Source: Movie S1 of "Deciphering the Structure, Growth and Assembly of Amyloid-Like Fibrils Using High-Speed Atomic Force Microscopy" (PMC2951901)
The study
The authors use high-speed atomic force microscopy (HS-AFM) in liquid to image lithostathine, a protein found in lesions of Alzheimer's disease. Trypsin cuts the full-length protein to its S1 form, which makes filaments. The thinnest are called protofibrils; the paper calls assemblies of several protofibrils fibrils.

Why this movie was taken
To watch the protein in real time on mica. It is cell-free: purified recombinant lithostathine (40 µg/ml) in buffer at pH 8, about 30 min after trypsin was added to the fluid cell. There is no fluorescent marker; it is a single-panel height map, where brighter should mean higher above the mica. The height scale is adjusted automatically, so brightness cannot be compared strictly between frames. Filaments and globular structures may be in view. Scan 300 × 300 nm, 128 × 128 pixels (about 2.3 nm per pixel), 1 image/s, playback five times faster; no printed clock. It is not stated whether the 211 frames are one continuous sequence or the same area. The scanning tip can sometimes disturb the sample.

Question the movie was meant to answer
What, if anything, changes over time in the filaments' length, position and contacts with one another?

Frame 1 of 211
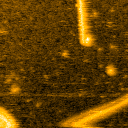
Trypsin clips a short N-terminal peptide from lithostathine, and the resulting S1 protein, no longer soluble near neutral pH, assembles into protease-resistant filaments. Earlier structural work suggests S1 tetramers stack into the thinnest filaments, the protofibrils, which can then associate into fibrils. Only purified protein, trypsin, buffer and mica are present, so any change must come from protein–protein and protein–surface contacts, thermal motion or a push from the scanning tip. The movie can test whether filaments grow or shrink at their ends, drift over the mica, or join sideways.

About 30 minutes after trypsin addition, assembly is already well advanced. One straight filament ends within the area, with about 100 nm of it in view, and its end carries a taller globular mass. That mass could be protein adding to the end, an aggregate stuck there, or a local deformation. A second, broader filament lies well apart at a steep angle to it; its high ridge and lower shoulder suggest two protofibrils side by side, though tip shape could produce the same profile. Isolated globules roughly 20–25 nm across, widened by the tip, are probably S1 oligomers rather than monomers. A broad, tall band cut off at the edge is probably the flank of another filament, though an aggregate is possible. One frame cannot show whether any of these are exchanging protein.

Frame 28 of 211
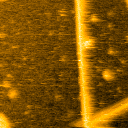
The straight filament lengthens past its old end until it meets the second filament. If frames are consecutive at 1 per second, its end stays put for about 9 s, then advances every frame from frame 10: about 30 nm past its old place by then, another 110 nm by frame 15 (about 23 nm/s overall, in uneven steps), and into contact with its neighbour at frames 16–17. A still end that starts abruptly suggests a pause being released, rather than slow steady growth. Neighbouring globules, the globule beside its original end and the second filament share only a small drift, so the stage did not cause this advance.

The side globule stays behind as the filament passes, so it was not a growing cap. If it is bound to the filament, its fixed position favours S1 adding at the end, probably as oligomers; if it is stuck to mica, the whole filament could have slid lengthwise, pushed by the tip or drifting. The far end is out of view, so neither is excluded.

From frame 17 the contact persists, but the two filaments keep their steep angle without aligning sideways. Whether the arriving filament stops there or crosses over is unresolved.

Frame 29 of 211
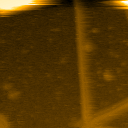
The filaments themselves probably do not change over this one frame. Their contact persists at the same steep angle, and the globule beside the straight filament keeps its place against it. The sudden dimming is not protein loss: very tall material at the upper edge now stretches the automatic height scale, so both filaments look low.

That material was probably there already, because both upper corners of frame 28 showed raised edges. Globules near the top shift down by about 30 nm, the side globule by about 10 nm, and those lower down hardly at all. A graded shift shared by separate globules points to the scanner settling early in the scan, perhaps after the imaging area was moved, rather than to assembly or sliding.

The newly exposed bodies, far taller than the filaments, are probably large S1 aggregates. The straight filament continues between them, so its far end is still out of view and growth versus sliding remains undecided.

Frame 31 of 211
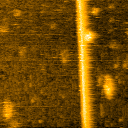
The filament assembly probably has not changed over these two frames; the imaged area is moving across it. Separate globules shift together, first about 30-60 nm away from the tall aggregates, then back. The aggregates and the second filament therefore leave view, and nothing shows the filament contact breaking or the aggregates dissolving. With the aggregates gone, the height scale resets, so the straight filament stands out without having gained protein.

The two free globules lower down look elongated, and neighbouring globules lie farther apart along the filament's direction. This shared stretch, as the area moved during the scan, argues against oligomers fusing or growing. It also suggests the shift at frame 29 was repositioning rather than the scanner settling.

The straight filament now spans the full field with the side globule still against it, so their association survives. With neither end in view, growth and sliding cannot be separated here.

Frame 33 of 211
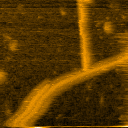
The straight filament most likely makes an end-to-side contact, forming a T-junction with its neighbour. As the imaged area moves along it, the junction returns to view still intact, and the mica beyond it carries no continuing filament. That answers the question left at frame 28: the filament does not visibly cross over, although a short overlap or a turn along its neighbour would be hard to exclude. Its apparent shortening is shared by the spacing between the junction and a free globule, so it reflects the moving area rather than subunit loss.

The second filament curves and, about 100 nm from the junction, broadens into several parallel ridges, which suggests protofibrils bundled side by side. At frame 32 another arm, the band at the edge since the start, converged toward it from the opposite side. By frame 33 bare mica lies along most of the arm's expected course, and only a rounded stub remains near where it entered the area. The free globule beside it stays in place, so this loss is hard to put down to distortion alone. The arm may have broken, been pushed aside by the tip as the area moved, or swung into the bundle; the event fell between scans, so lateral joining is not shown.

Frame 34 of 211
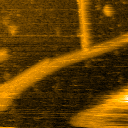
The filament network most likely keeps its architecture here, while the imaged area moves to expose more of it. The T-junction, the free globules and the bundle's shoulder all shift the same way. The shift grows from about 40 nm for globules scanned early to about 50 nm at the junction and shoulder, and roughly 85 nm or more farther down. The bundle's shallower slope follows that gradient, so it need not be swinging or straightening. Distortion this large also weakens the case that the missing arm at frame 32-33 swung into the bundle.

The bundle still widens abruptly at the same shoulder, about 90 nm from the junction. This is probably where an additional protofibril ends or joins side by side, so the association looks already established rather than forming now.

A broad, taller body enters beyond the bundle, probably an aggregate or thick fibril bundle. It is newly exposed, not newly assembled, as far as these frames show.

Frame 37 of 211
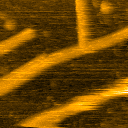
A second filament extends or slides onto bare mica here, and imaged-area drift does not explain it. Its end starts as the rounded stub left close to where the lost arm had lain, so it may be that arm's loosened end rather than a new filament. It barely moves until frame 35, then advances about 75 nm by frame 37 (35–40 nm/s if frames are consecutive). Meanwhile the nearby free globule, the T-junction and the bundle's shoulder drift only about 5–10 nm, mostly the opposite way along the field.

The end moves along its own axis, stays blunt and keeps roughly the same width. Either S1 adds at that end or the whole filament slides lengthwise. As with the first filament, the end sits still and then goes quickly. The speed would need rapid addition of protein but does not by itself rule it out, while the recent loss of the arm makes a push from the tip a real possibility. The far end is hidden, so the choice stays open.

The filament runs nearly parallel to the bundle but has not touched it, and the T-junction holds. The taller body beyond now resolves into a curved fibril, so frame 34's blocky, aggregate-like shape was probably exaggerated by scan distortion.

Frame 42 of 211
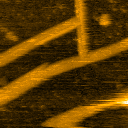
A second end-to-side junction forms here. The advancing filament crosses the bare mica and meets the side of the straight filament at frame 42, about 90 nm from the first T-junction. Measured against the free globules and that junction, which share only a modest drift of the area, its end covers roughly 110 nm in five frames. It advances in every frame, but unevenly, from about 10 to 30 nm per frame.

Its average pace since it started, about 26 nm/s, is close to the first filament's, and the end stays blunt on a straight path. Repeated S1 addition at the end, probably as oligomers, fits this, and the matching pace suggests the two advances share a mechanism. Lengthwise sliding remains open because the far end is hidden.

The straight filament shows no clear bend or shift on contact, and nothing emerges on its far side. It may simply block the arriving end. Whether the contact is a stable bond needs later frames. The parallel bundle has not joined sideways.

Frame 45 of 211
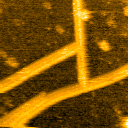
Both end-to-side junctions hold, so the second contact now looks stable for at least a few seconds rather than a passing touch. The arriving filament stays butted against the straight one, nothing emerges on the far side, and the straight filament does not visibly bend. Its advance has therefore stopped at its neighbour, as the first filament's did, which suggests that a filament's flank blocks the incoming end. Whether the end is bonded or merely halted is still unclear.

The network does not rearrange: the free globules, both junctions and the bundle's shoulder all travel about 60–70 nm the same way, so the imaged area is shifting. One loose body does pass by. At frame 44 a tall piece appears beside the straight filament, cut off along a scan line, and it is gone at frame 45. It was probably a filament fragment or aggregate moving, or being knocked away by the tip, during the scan.

A globule against the straight filament re-enters view about 170 nm from the first junction, probably the side globule from frame 1, still in place.

The arriving filament and bundle show parallel ridges along their length, probably paired protofibrils, although a double tip could mimic this. If so, that end may have advanced as a ready-made pair. Growth versus sliding remains open.

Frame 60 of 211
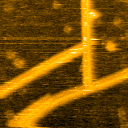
The network holds still for these 15 frames: both filament ends stay stopped against their neighbours' flanks. The second contact has now lasted about 18 s, if frames are consecutive. At its earlier pace, the arriving filament would have added or slid another 270 nm or more, yet neither it nor the straight filament buckles and nothing emerges beyond the contact. So the advance really has halted there, probably because the neighbour blocks either subunit access or further sliding.

The junctions stay about 95 nm apart despite repeated tip passes, so binding to each other, to mica or both must hold them. The bundle's shoulder also keeps its distance from the first junction; if it is a protofibril end, it is not growing measurably. No sideways joining occurs.

The straight filament's slight rotation is not real pivoting, since globules share the same graded drift, about 15–20 nm early in the scan and 7–12 nm later. The arriving filament's double ridge does not persist, weakening my ready-made-pair suggestion at frame 45.

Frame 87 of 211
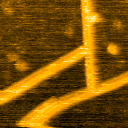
The network stays locked for another 27 frames. The second contact has now lasted about 45 s, if frames are consecutive. Both arriving ends remain stopped, the junctions stay about 97 nm apart, and the side globule keeps its place about 75 nm from the second one. The modest shifts (about 8–14 nm) and slight tilt follow the graded drift shared by the free globules.

The bundle's shoulder also stays about 90 nm from the first junction. If it is a protofibril end, no neighbouring flank visibly blocks it, yet it does not grow. So blocking may not be the whole explanation for stalled ends: low S1 supply or an inactive end could also contribute. The gap between the parallel filament and bundle does not narrow, so lying nearly parallel has not been enough to draw them together.

One faint globule on open mica is no longer discernible. It may have detached, but other low globules also blur in this noisier frame, so loss is uncertain.

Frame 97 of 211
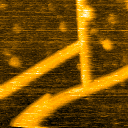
The filament network stays locked, but small pieces of protein seem to come and go around it. In frames 90 to 92 a streaky patch sits on the mica in the angle between the two junctions, shifting toward the first junction by frame 92, and it is gone by frame 93. The streaks suggest a loosely held body moving during the scan, probably an S1 oligomer diffusing, landing or being pushed by the tip.

A low bump against the straight filament's flank, clearest at frames 96–97, lies about 50 nm from the first junction. A faint bump already showed at this spot around frames 49–60, so it is more likely a resident particle or a favoured binding site than the streaky body come to rest. Faint new globules on open mica at frame 97 could be fresh arrivals.

So some loose protein is probably still present, which slightly weakens low supply as the reason the ends stall, unless it cannot assemble. The second contact has lasted about 55 s, and both junctions share the globules' 13–17 nm drift. The bundle's shoulder looks sharper but stays about 90 nm from the first junction, so it has not measurably grown.

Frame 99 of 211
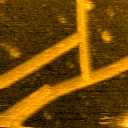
The filament network stays locked while loose protein around it keeps exchanging places. Both junctions hold, the second for about 57 s, and they move with the free globules in a shared 15–20 nm drift. The bundle's shoulder is still roughly 90 nm from the first junction, so it shows no clear growth.

The low bump on the straight filament's flank persists at frame 98 but is hard to see at frame 99, when a faint globule lies on open mica about 25 nm from its place. That could be the same S1 oligomer released or nudged by the tip, but the bump has faded and returned at this spot before, so real release is uncertain. One of frame 97's faint new globules is also already lost, which fits weak binding to mica.

A tall body enters at the far corner as the area drifts. It lies where the curved fibril seen at frames 34–44 should be, measured from the first junction, so it is most likely that fibril returning to view rather than newly assembled material. The streaks beside it are more likely its poorly tracked tall edge than mobile protein.

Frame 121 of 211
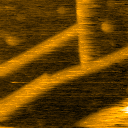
The filament network remains locked, with no net growth, sliding or sideways joining. Both end-to-side junctions hold, the second now for about 79 s if frames are consecutive. The bundle's shoulder stays about 90 nm from the first junction, so this possible protofibril end remains stalled too. The junctions, shoulder and persistent globules share a graded drift of about 20–30 nm.

The straight filament's apparent thickening at frame 121 is probably poor tip tracking: it smears on one side only, as the globules do, so a newly attached protofibril is unlikely.

The low bump on the straight filament's flank shows again around frames 104–112 at its earlier spot, about 50 nm from the first junction. Its return to one place suggests a particle held there but poorly resolved in some scans, or a site that oligomers revisit, rather than a string of random landings. A faint bump on the bundle's flank at frame 110 does not last. Two or three larger globules stay put on the mica, so binding strength probably varies.

The tall corner body resolves into the broad curved fibril seen earlier, roughly parallel to the bundle. Its crossing of the field's edge lies about 140 nm from the first junction, as at frame 43, so it too has stayed in place while out of view.

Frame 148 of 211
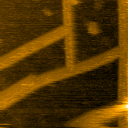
The network stays locked while the drifting area exposes more of it, so its stability now looks collective. A broad new filament, nearly parallel to the straight one, appears at the edge from frame 134. It then moves with the pocket globule, and that shared drift of about 30 nm places it just out of view at frame 121, so these frames do not show when it arrived.

The bundle's narrow arm meets this filament about 120 nm from the first T-junction, ending there or crossing it; the far side is hidden. Such contacts probably help pin the bundle. A continuation of the new filament beyond the tall fibril suggests that they cross, and stacking could contribute to the height there.

The second junction has lasted about 106 s, and the bundle's shoulder remains about 90 nm from the first junction. The side globule is re-entering near its former place, arguing against recent sliding past it. The straight filament's narrower profile supports poor tip tracking, rather than protein gain, at frame 121.

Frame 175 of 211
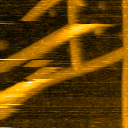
The curved tall fibril breaks loose and sweeps across the network, which otherwise stays pinned. Through frame 173 both junctions hold (the second for about 131 s) and the fibril keeps the corner place it has had whenever it was in view since frame 34, though it looks streakier. At frame 174 it breaks up into pieces cut off along scan lines, and by frame 175 the corner is empty, far too large a change for the globules' roughly 10 nm drift. The pieces are probably one fibril jumping tens of nanometres within a scan, though its path was not seen and several bodies are possible.

At frames 174–175 one piece lies along or over the arriving filament and across the straight one, tallest at the crossing, so it probably rides on top. Others raise part of the bundle. Growing streakiness before release suggests its hold was loosening; tip pushing is likely, and thermal motion could contribute. Lasting association is not shown.

The filament at the edge runs unbroken through the vacated corner, supporting the idea that the fibril had been stacked across it. Such a fibril, partly raised off the mica, would be less firmly held than the filaments lying flat. The bundle's T-junction survives; the second junction is partly covered.

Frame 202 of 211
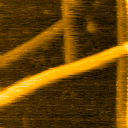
The loose fibril most likely docks on top of the bundle, stacking along it. It tries other positions first. At frames 176–178 it rests as a smooth filament on open mica beside the arriving filament, no taller than its neighbours, so its earlier height came from lying across others. It is swept again at 179–180, lies across the arriving filament at 181–183, with about double height where they overlap, and is a streaky ridge along that filament at 184. By frame 185 that filament is low again and the bundle carries a smooth new ridge that stays through frame 202, about 17 s.

The ridge stands about twice as high as single filaments along its visible length, over broad bundle and narrow arm alike. It is about one filament wide, and the bundle's footprint beneath hardly changes. So the fibril has added a second layer rather than packing alongside. It appears over about 300 nm within one scan, far faster than the ends advanced earlier, which favours capture of a ready-made fibril over growth along the bundle. Long parallel contact probably supplies many weak bonds; the tip may have delivered it.

The ridge also reaches the edge filament. Both junctions survive, the second for about 160 s, and shift with the pocket globule's drift.

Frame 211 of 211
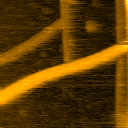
The docked fibril stays stacked on the bundle to the end, so this lengthwise association has now lasted about 26 s if frames are consecutive. The ridge keeps its bend and breadth with no visible peeling, and at frame 211 it still stands about twice as high as the single filaments. Its dimmer look is not protein loss, since the filaments dim together as tall material at the edge resets the height scale. Where it crosses the edge filament, cut-off streaks come and go between frames 205 and 211. The fibril there is probably raised and less firmly held, though poor tip tracking over a tall crossing could do the same.

Both end-to-side junctions hold, the second for about 169 s, with only about 5 nm of shared drift. Over the whole movie, filament ends advance until they meet a flank and then stop, while the one clear new lengthwise association is a ready-made fibril lying down on top of a bundle. Growth versus sliding, and how far the tip helped, remain unresolved.

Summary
Trypsin-cut lithostathine (S1) forms filaments on mica with no cell machinery, so binding between proteins, binding to mica, thermal motion and tip forces shape the network. Times assume consecutive frames at 1 per second. One filament end stays still for about 9 s, then advances at roughly 23 nm/s and meets a neighbour's flank at 16–17 s, making a T-junction. At 32–33 s a nearby filament arm is lost, leaving a stub; from about 35 s a second end advances from that spot at about 26 nm/s and stops against the first filament at 42 s. Both junctions then persist to the end (211 s), while small, probably oligomeric globules appear and vanish nearby. Most other displacements, including a new filament entering from 134 s, come from the imaged area moving. At 174 s a curved fibril, in the same place whenever in view since 34 s, breaks loose. It rests on open mica (176–178 s), lies across and then along the second filament (181–184 s), and by 185 s most likely lies on top of the bundle, doubling the height there until the end, about 26 s later.

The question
The movie answers this partly. Length: two filament ends clearly advance (frames 9–17 and 35–42) and stop at a neighbour's flank; one arm disappears between frames 32 and 33, probably broken or pushed rather than dissolved. Hidden far ends leave S1 addition and lengthwise sliding unseparated. Position: the junctioned network stays pinned relative to persistent globules, while one fibril relocates (frames 174–185). Contacts: two end-to-side junctions form (frames 16–17 and 42) and persist. One lengthwise association forms at frame 185 by stacking on top of the bundle, not by packing beside it; its final approach was missed between scans. The bundle's earlier lateral assembly was not seen. Tip pushing remains possible throughout.

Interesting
1. Ends sit still, then advance at 20–40 nm/s, and stop at a flank. In a fungal amyloid imaged the same way, ends also alternate between growth and pause and are arrested by collision, but at about 10 nm/min (PMC12912973). Over 100-fold faster advance here means either very efficient S1 addition or sliding. Confidence in the motion is high, in its cause low. Test: track both ends of isolated filaments with fixed marks along them, vary S1 concentration, and vary tip force.

2. The bundle's shoulder, possibly an unblocked protofibril end, stays about 90 nm from the first junction until covered late, while other ends moved fast. Ends may differ in polarity or activity. The stall is fairly certain, its cause is not. Test: add fresh S1 and follow the shoulder and free ends together.

3. A fibril detached and stacked along the bundle within one scan, so ready-made fibrils can build a second layer. Confidence in the stacking is fairly high; tip delivery is plausible. Test: vary tip force and scan direction, compare unscanned areas, and image faster.

4. Filaments repeat two directions, but about 65–70° apart rather than 60°. Mica can orient amyloid, as for Aβ25–35 along lattice directions (PMC11476711), yet this angle, a curved bundle and scan distortion leave lattice guidance here only a guess. Test: resolve the mica lattice in the same area and measure many filaments.

